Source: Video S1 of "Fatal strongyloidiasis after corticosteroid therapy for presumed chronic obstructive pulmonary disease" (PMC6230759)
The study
The authors describe one 56-year-old man in Nepal with a history of chronic obstructive pulmonary disease and treated pulmonary tuberculosis, who had received corticosteroids and was admitted with respiratory and abdominal complaints. Broncho-alveolar lavage, stool, sputum and blood were examined in the hospital laboratory.

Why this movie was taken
It records the microscopic examination of a wet preparation of the patient's stool, part of a search for intestinal parasites, including the nematode Strongyloides stercoralis. In the text it is cited before the account of anthelmintic treatment, so the sample is probably pre-treatment, but this is not stated for the movie. It is a single panel that appears to be transmitted light without fluorescent markers; colours are not reporters. Magnification, scale, frame interval and real duration are not given. The 'Made with InShot' text is a video-editing watermark, so cuts or speed changes are possible.

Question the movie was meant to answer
Are parasites present in the stool preparation and, if so, what do they look like, how many are there, and do they move?

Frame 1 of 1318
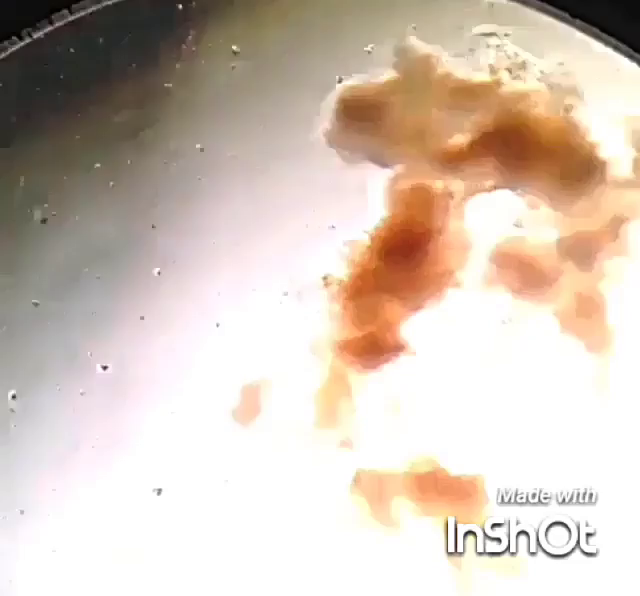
The system is a fresh sample of this patient's gut contents, suspended in fluid so that anything alive in it can still move. Stool carries food residue, mucus, bacteria and shed cells, along with any parasite stages leaving the intestine. In a Strongyloides stercoralis infection, as known from other work, parthenogenetic females live in the small-intestinal mucosa and lay eggs that hatch there, so stool usually contains rhabditiform larvae rather than eggs. Some larvae can become infective filariform larvae inside the host and re-enter through the gut wall or perianal skin. Corticosteroids can amplify this autoinfection, probably by weakening type 2 immunity and perhaps by promoting larval development, and migrating larvae pass through the lungs. That makes this man's steroid exposure and combined respiratory and abdominal complaints relevant, though COPD and past tuberculosis could also explain the chest symptoms.

The movie tests whether worms are present and alive, since a nematode would bend its body by muscle contraction against its pressurised cuticle. At this moment I can identify no larva: irregular, dense faecal aggregates lie in fluid with scattered small particles, none convincingly worm-shaped. Glare and thick clumps could hide slender transparent larvae, so this does not exclude infection, and one frame cannot show motility.

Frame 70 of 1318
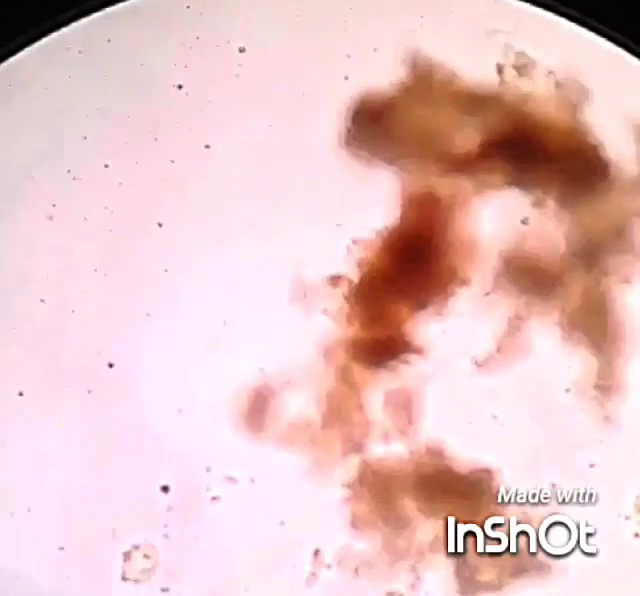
A slender, translucent body, probably a live nematode larva, has been bending in and out of the field, the first sign of active movement in this sample. It first dipped in from the upper margin as a curved stretch of body, then swung a finely tapered end to and fro, withdrew, returned as a short curve, withdrew again and showed once more as a thin dark tip. It has stayed out of view for the last third of the interval. Neighbouring particles and faecal aggregates kept their arrangement throughout, so flow or a shift of the slide explains this poorly. Alternating contraction of longitudinal muscles against the pressurised body cavity would produce such repeated bending. The fine taper would suit a nematode tail, although too little of the body showed to identify species or stage, and a fibre moved by a hidden worm remains possible.

Nothing else moves on its own. With less glare, a curved strand between the aggregates and a round, granular body have become visible, but both stay still and could be food residue or host material.

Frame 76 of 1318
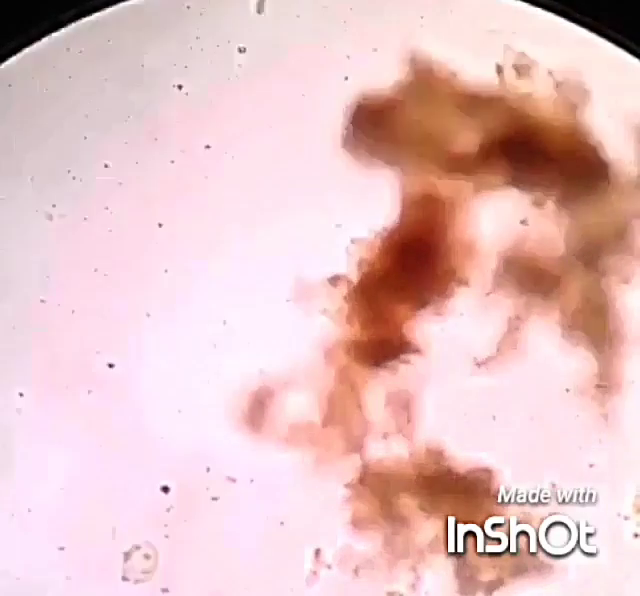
A probable larva is still active just beyond the upper edge: a short, blunt-looking piece of a slender body has come into the field after nothing was visible there at the previous frame. It was still out of sight partway through the interval and appeared only toward the end, while the particles around it and the faecal aggregates stayed in place. Coming and going against such a still background strengthens the case for self-powered movement over drift. In nematodes generally, dorsal and ventral muscles contract in alternation, so one body region can swing in and out without the worm travelling far.

This end looks rounder than the finely tapered one seen earlier and enters well to one side of it. It may be the same worm's other, head end, or a second worm; so little shows that neither this nor the species or stage can be settled. The round, granular body and the curved strand remain still, so neither gives any sign of life. The brief dimming across the field was a camera exposure change.

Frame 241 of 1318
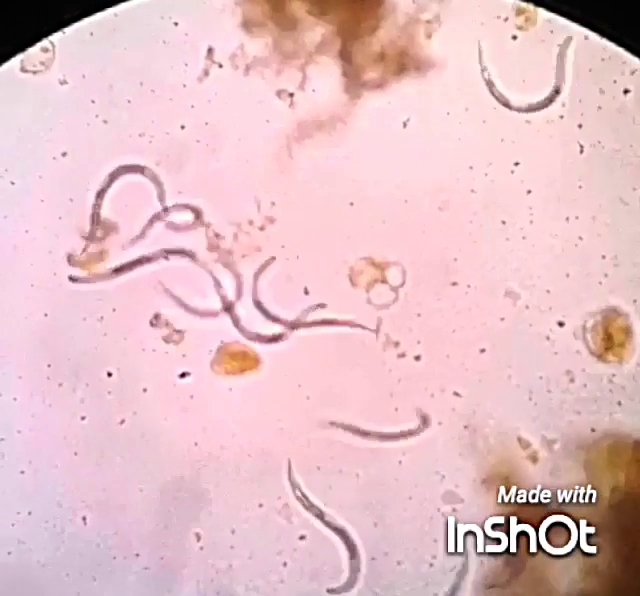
This stool carries many live nematode larvae, and they swim by throwing their bodies into changing curves. The examiner moved the slide to a new area, where about eight slender worms lie in one field, several tangled around a scrap of debris. Once the field had nearly stopped shifting, the larva by the upper aggregate flipped from an arch to a U, and one below the tangle apparently moved up to join it. Nearby round bodies and particles barely changed their arrangement, so muscle contraction rather than flow drives this. In nematodes generally, shortening one side against the pressurised cuticle while the other relaxes makes such bends.

The tapered tails and darker midbodies, probably the intestine, fit rhabditiform Strongyloides, but the oesophagus and tail tip are unresolved, so species and stage stay unproven. So many larvae in one field suggest a heavy burden, possibly amplified by corticosteroids, though a concentrated preparation could also explain it. The three-lobed body may be pollen; it and the granular bodies show no movement of their own.

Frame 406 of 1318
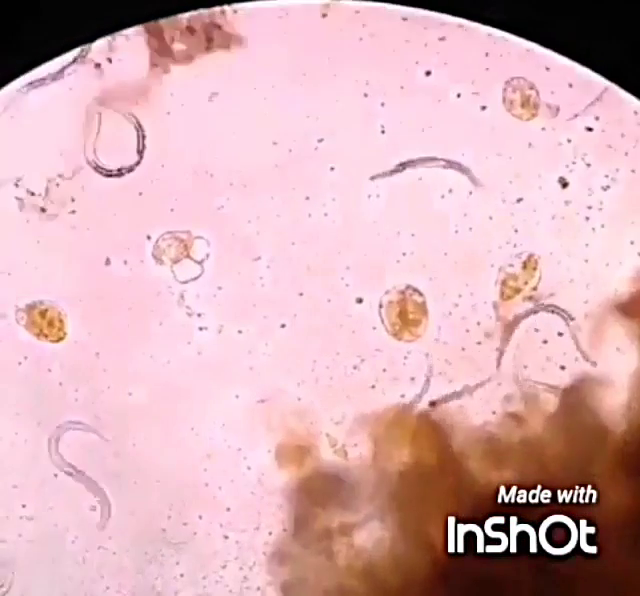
The larvae keep swimming vigorously and independently, and at first the knot around the debris scrap persists: its four or five members slide across one another while one larva beside it draws clear. The recording then appears to have been interrupted or cut. Between two nearly consecutive frames every worm changes place at once and the knot is reduced to two or three, while the three-lobed body and the other debris hardly shift. How and how fast the knot came apart was therefore not recorded, although its loss shows that the worms were only loosely entangled, not fixed to the scrap.

After the break, bodies pass between C, S and nearly straight shapes, and several change place, while the three-lobed body and its round neighbour keep their spacing even as the slide is shifted. Several larvae bend against the large faecal aggregate, with parts of their bodies hidden. Thin fluid gives a nematode little grip, whereas debris, like mucus or tissue, offers something to push against, but nothing here shows attraction to it.

About eight larvae are again at least partly visible in this overlapping area, which supports high density in this preparation. Diagnostic mouth, oesophagus and tail details remain unresolved. The three-lobed body, with two clear sacs, looks more like conifer pollen.

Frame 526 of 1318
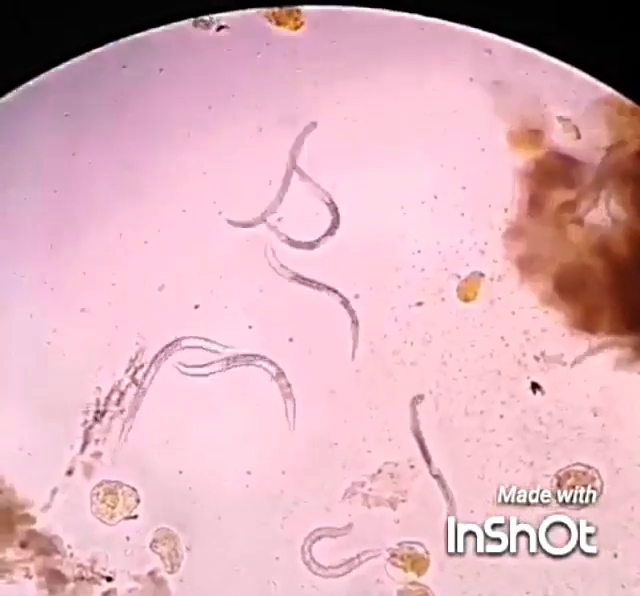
The larvae stay vigorous in the area across the aggregate, so their motility is widespread rather than limited to one cluster. The examiner moved the slide past that aggregate, and about eight worms are at least partly visible again. Some may be ones already seen, so the counts should not simply be added.

One larva keeps an end beside a granular body while the rest of it goes from an S to a tight loop, a hook and a C. The granular body and its neighbour hardly move relative to each other. That end is probably caught or pressed there, so muscle contraction bends the body without carrying it away. Feeding is another possibility, but no mouth or pharyngeal pumping is resolved.

Near the fibrous debris, two larvae that were apart now overlap, and the upper pair repeatedly changes how it crosses. Chance contact at this density could explain both. The visible worms are broadly similar in length, as expected if larvae of similar age are being shed, but their stage remains unproven.

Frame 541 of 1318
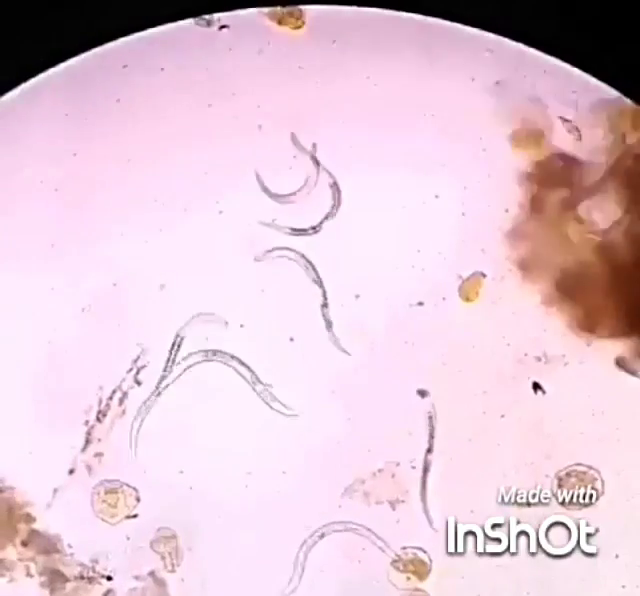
The larvae are thrashing: they reverse their bends quickly but gain little ground. Beside the fibrous debris, the outer larva of the crossed pair goes from an arch to a U and back to an arch, so contraction has probably switched from one side of its body to the other and back again. The central larva also reverses its curves. Surrounding particles hold their places, which excludes flow or stage movement.

At ordinary video speed this cycle would take about half a second, close to the swimming rhythm of Caenorhabditis elegans in fluid, but playback speed is unknown here.

The larva at the granular body straightens from its hook and then arches again, with the same end still there, supporting a caught or pressed end. Both crossed pairs keep changing how they overlap, as expected of worms in chance contact rather than fixed together. This vigour indicates working nerves and muscles, but does not settle the species.

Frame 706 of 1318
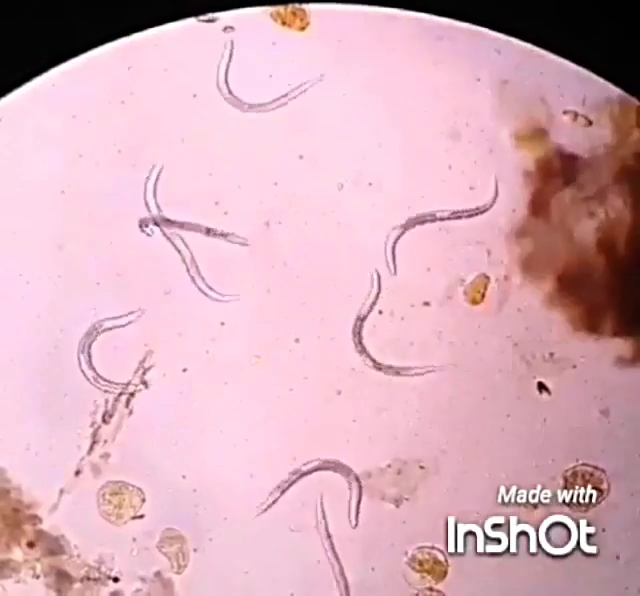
The larvae do travel as they thrash, each on its own course and at its own rhythm. With the debris fixed in place, the upper crossed pair parts, one worm heading away from the other, which approaches the large aggregate. The central larva crosses a worm that has left the fibrous debris, so contacts form and break, as expected from chance encounters. Bends passing along the body probably push on the fluid and produce this slow net progress. Over nearly the same frames, the worm that heads away reverses its bend about every 8.5 frames, while the one nearer the dark fleck takes about 13, so each worm's own nerves and muscles set the pace rather than any shared disturbance.

The larva at the granular body came free early and swam off, making its hold temporary; feeding is unsupported but not excluded. Thin, curved parts appear and shift at the aggregate's edge, so another larva is probably moving inside, and the eight or so in the open may undercount the worms.

In sharper focus, some bodies show a paler end, a darker midbody and a fine tail. A pale gap midway could be the genital primordium, prominent in Strongyloides rhabditiform larvae (PMC13461727), but this is a guess.

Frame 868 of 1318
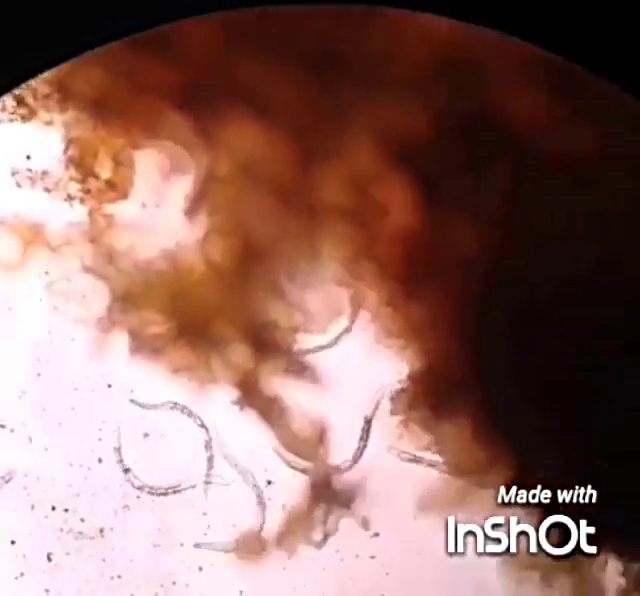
The larvae occupy the solid stool as well as the fluid, so counts of free swimmers miss some. Early on, a long curved body shows through the thin part of the aggregate flagged in my last note, supporting a larva inside. As the examiner moves on, worms appear along a much larger, opaque mass. Now one arcs across a gap in it, another curves beneath a strand of debris, and a third shows only one part at the edge.

The open fluid crossed on the way held fewer worms, so their distribution is patchy. Larvae may still be emerging from the mass, or may be slowed where debris confines them; attraction to it is not shown.

Bending continues in the open. Near a dark fleck, what is probably one larva goes from an arch to a nearly closed loop around it, while two others now cross into a ring beside the mass. This again looks like muscle-driven thrashing with chance contact. No new detail settles species or stage.

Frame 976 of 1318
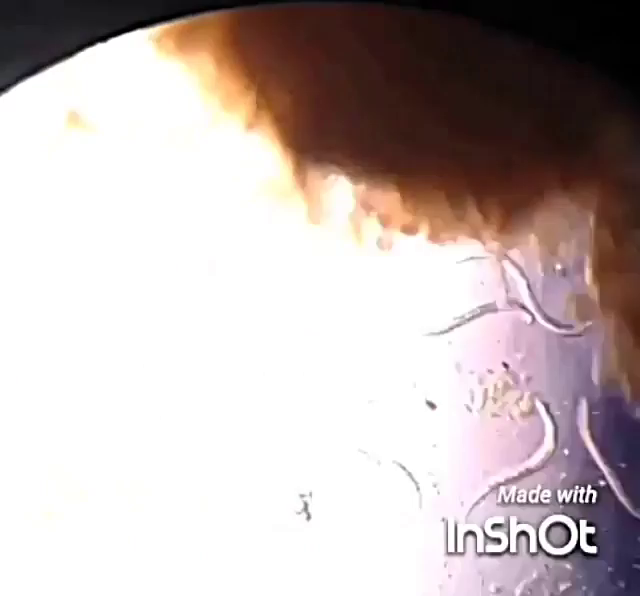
The larvae remain vigorous along the big stool mass and in the fluid below it, extending the dense population into another part of the preparation. Before the examiner moved on, the two beside the mass opened from their ring, parted and crossed again, while the one in the gap went from a bow to nearly straight and back. Such brief, changing overlaps again suggest chance contact between crowded worms.

A straight, tapered body passed on the way proved to be a live larva: it lay nearly straight for a while, then hooked one end and rose into an arch as nearby debris kept its arrangement. A momentarily straight worm is therefore not necessarily a dead one. A neighbour curled from a J into an almost closed loop.

In the new area, the granular clump and a dark fleck keep their spacing while the larvae change shape, so muscle power rather than flow moves them. Two near the mass go from separate to crossed, and one below goes from a tight arch to a looser curve with an end now at the clump, with no evidence of feeding.

At least five are visible, but glare hides much of the fluid, so this is not evidence of fewer worms. Species and stage remain unresolved.

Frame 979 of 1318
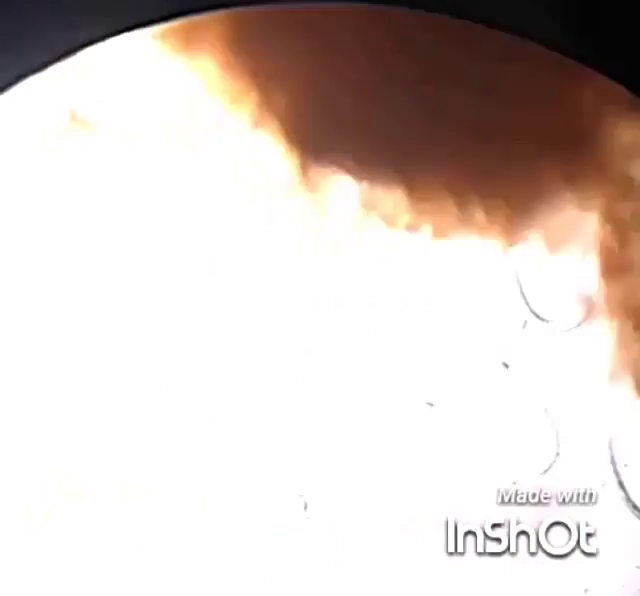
The larvae probably go on bending, but this very short interval adds little. The camera's exposure jump washes out most of the thin, transparent bodies and the granular clump, so their disappearance does not mean that worms left, died or dissolved.

The larva on the outer side of the clump gives the clearest sign of activity. Its visible part now lies farther from the clump and follows a smoother curve, while the two dark flecks keep their positions. Muscle contraction therefore explains this better than flow or slide movement, though the loss of one edge to glare may exaggerate it. The larva beside the stool mass still forms a curve, perhaps slightly deeper, and the one at the clump shows only a faint arc in much the same place. Its crossing partner is almost entirely hidden, so I cannot tell whether that pair separated.

A count here would miss live worms, and species and stage remain unresolved.

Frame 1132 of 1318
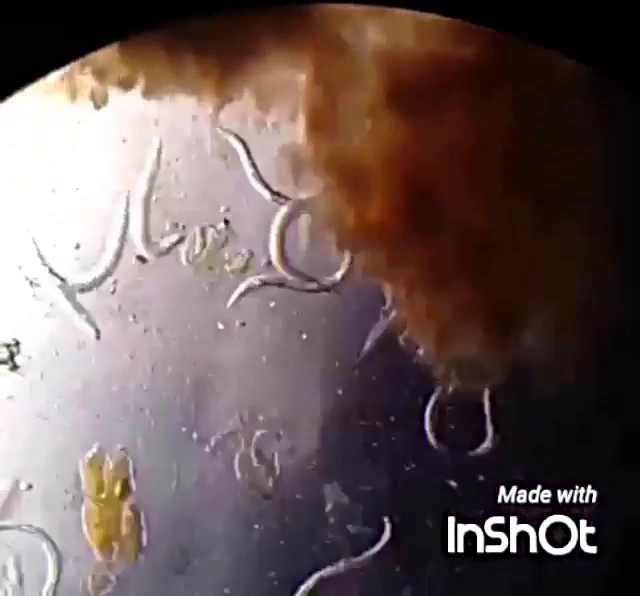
The larvae were still there and still thrashing: as the glare cleared, worms reappeared throughout the fluid, confirming that the earlier washout hid them rather than removed them. About eight could then be counted near the clump, so the previous count of at least five was too low, and about ten are at least partly visible now that the slide has been moved a little.

While the granular clump and neighbouring dark fleck kept their spacing, larvae near the clump went through coils, S-shapes and open arcs, and overlapping pairs kept changing their crossings. Muscle contraction, not the slide's movement, explains this. Before leaving view, a larva with one end at the stool mass straightened from an arch, as it might if debris held or supported that end.

Two curved arms now hang below the mass's tip. They are probably one larva bent into a U, its middle lost in shadow, because a single curved larva lay there as that part came into view. A ring-like figure at the mass's edge is likewise two overlapping worms, one C-shaped and one crossing its lower end. The relief-like look reflects altered lighting, not changed bodies. The large segmented body is probably food residue. Diagnostic mouth, oesophagus and tail details remain unresolved.

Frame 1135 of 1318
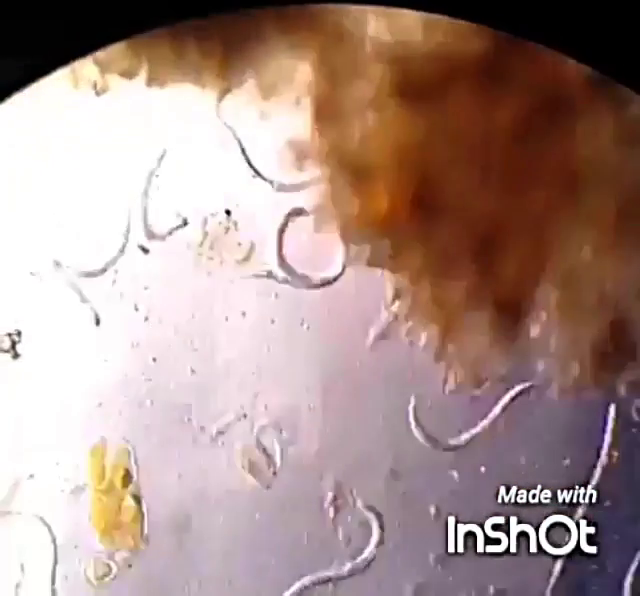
The larvae keep bending even over these few frames. The worm below the tip of the stool mass is now plainly a single larva, its middle running unbroken through the open fluid. It opened from a narrow U to a wide, lopsided curve, probably as muscle along the inner side relaxed and the opposite side shortened.

Below it, another larva hooked its end back on itself, while the worm above the two overlapping larvae at the mass's edge swung its end away and broke their contact. Those two went on enclosing a ring between them. Debris shifted only slightly, so these are active bends.

Brighter exposure reveals part of another larva beyond the mass and more of a long, straight body there, which shows no bend and so could be a resting worm or a fibre. Glare thins the worms on the other side, so neither change reflects worms arriving or leaving.

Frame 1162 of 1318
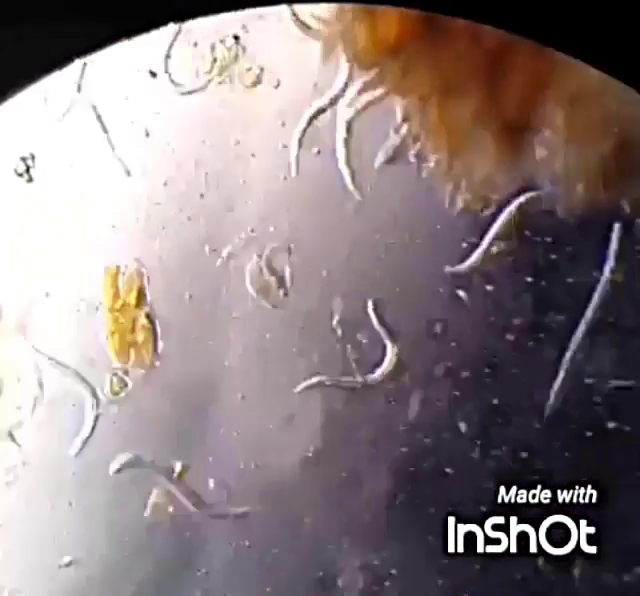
The larvae keep alternating their bends, and several return to earlier shapes. The one at the tip of the stool mass goes from a U through an arch to a U, then an oblique, nearly straight curve. The larva below passes from a C through S-shapes and an arch back to a C. After the examiner's shift, debris hardly moved while this continued, so dorsal and ventral muscles are probably still taking turns. Two larvae beside the food residue and the nearby yellowish scraps also reverse their curves.

The two overlapping worms at the mass's edge opened the ring between them, lay side by side, then parted. Both keep one end at the edge, possibly held by debris, while the rest swings.

The long, straight body beyond the mass shows no convincing bend and moved only with the slide, while its neighbours reversed more than once. It may be a resting or dead larva, or a fibre.

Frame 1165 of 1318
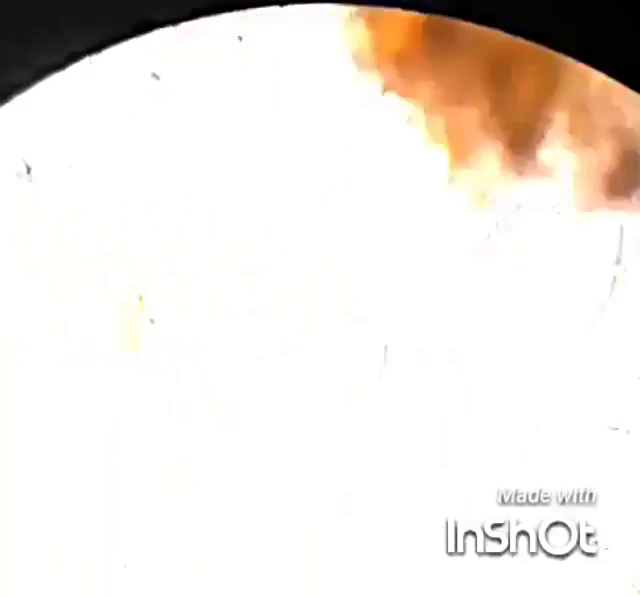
The larvae show no change I can confirm over these three frames. A camera exposure jump has erased nearly all the transparent bodies, so their disappearance again does not mean that worms left, died or dissolved. After the earlier washout, worms were again visible across the fluid, so the same is likely here, and this frame cannot be used for a count. The stool mass survives because it absorbs light, whereas the larvae are seen mainly by light bent at their edges.

The long, straight body beyond the mass offers one tentative clue. Its remaining faint edge looks gently curved and lies slightly farther outward, more than nearby debris has shifted. That could be a slow bend, which would favour a living larva over a fibre, but glare may have left only one edge, so its identity stays open. The larva nearer the field's centre keeps just a short trace close to its former bend.

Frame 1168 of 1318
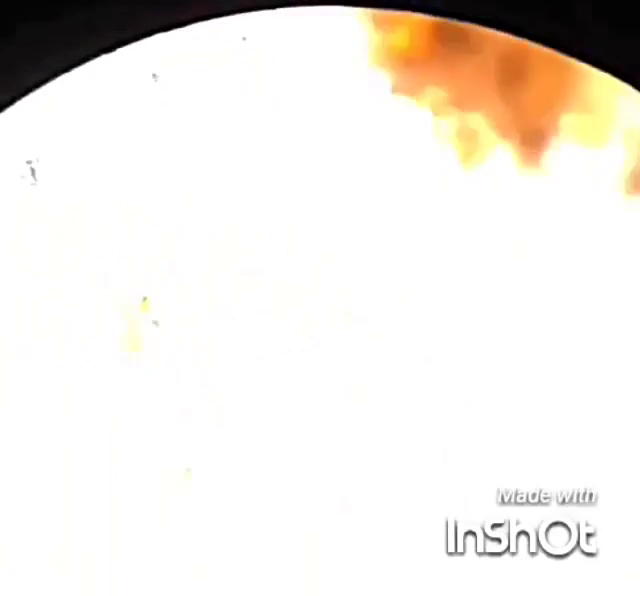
The larvae cannot be followed here: even the last traces of worms, the edge of the long body beyond the stool mass and the short piece near the field's centre, are now lost to overexposure. The small flecks and yellowish scraps keep their positions, so the examiner has not moved to a different area, and so few frames leave little time for every worm to swim out of view. The larvae are therefore probably still there and still bending, but this interval supplies no evidence of motility and cannot be used for a count.

Even the light-absorbing stool mass appears to lose its thinner margins, which is glare rather than stool breaking up or dissolving. Because the glare can shift the apparent edge of so dense an object, the gentle curve and outward shift I read in the long body last time are weak evidence of bending; whether it is a living larva, a dead one or a fibre remains open.

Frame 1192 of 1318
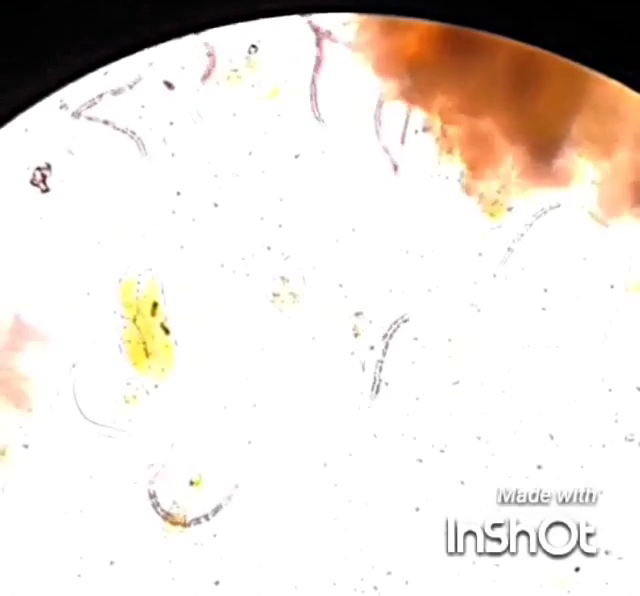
The larvae are alive and thrashing, as I had inferred: when the glare cleared, nine or ten worms came back at least partly into view, confirming that overexposure hid them. Once visible, the central larva went from a U through nearly straight into the start of the opposite curve, and the one below the tip of the stool mass did the same. Another larva curled from almost straight into a deep U around a small fleck. The yellowish scraps and flecks held their places, so contraction probably switched from one side of each body to the other. The central larva's opposite curve is still deepening, so its reversal takes more than the six or so frames since its deepest U; with only part of one swing visible, this gives a minimum and not a rhythm.

Two worms now seem to meet end to end in a V, although one sharply bent worm is possible. Several lie against the mass with parts hidden, so its margin still harbours larvae. The long, straight body is not recognisable here, and species and stage remain unresolved.

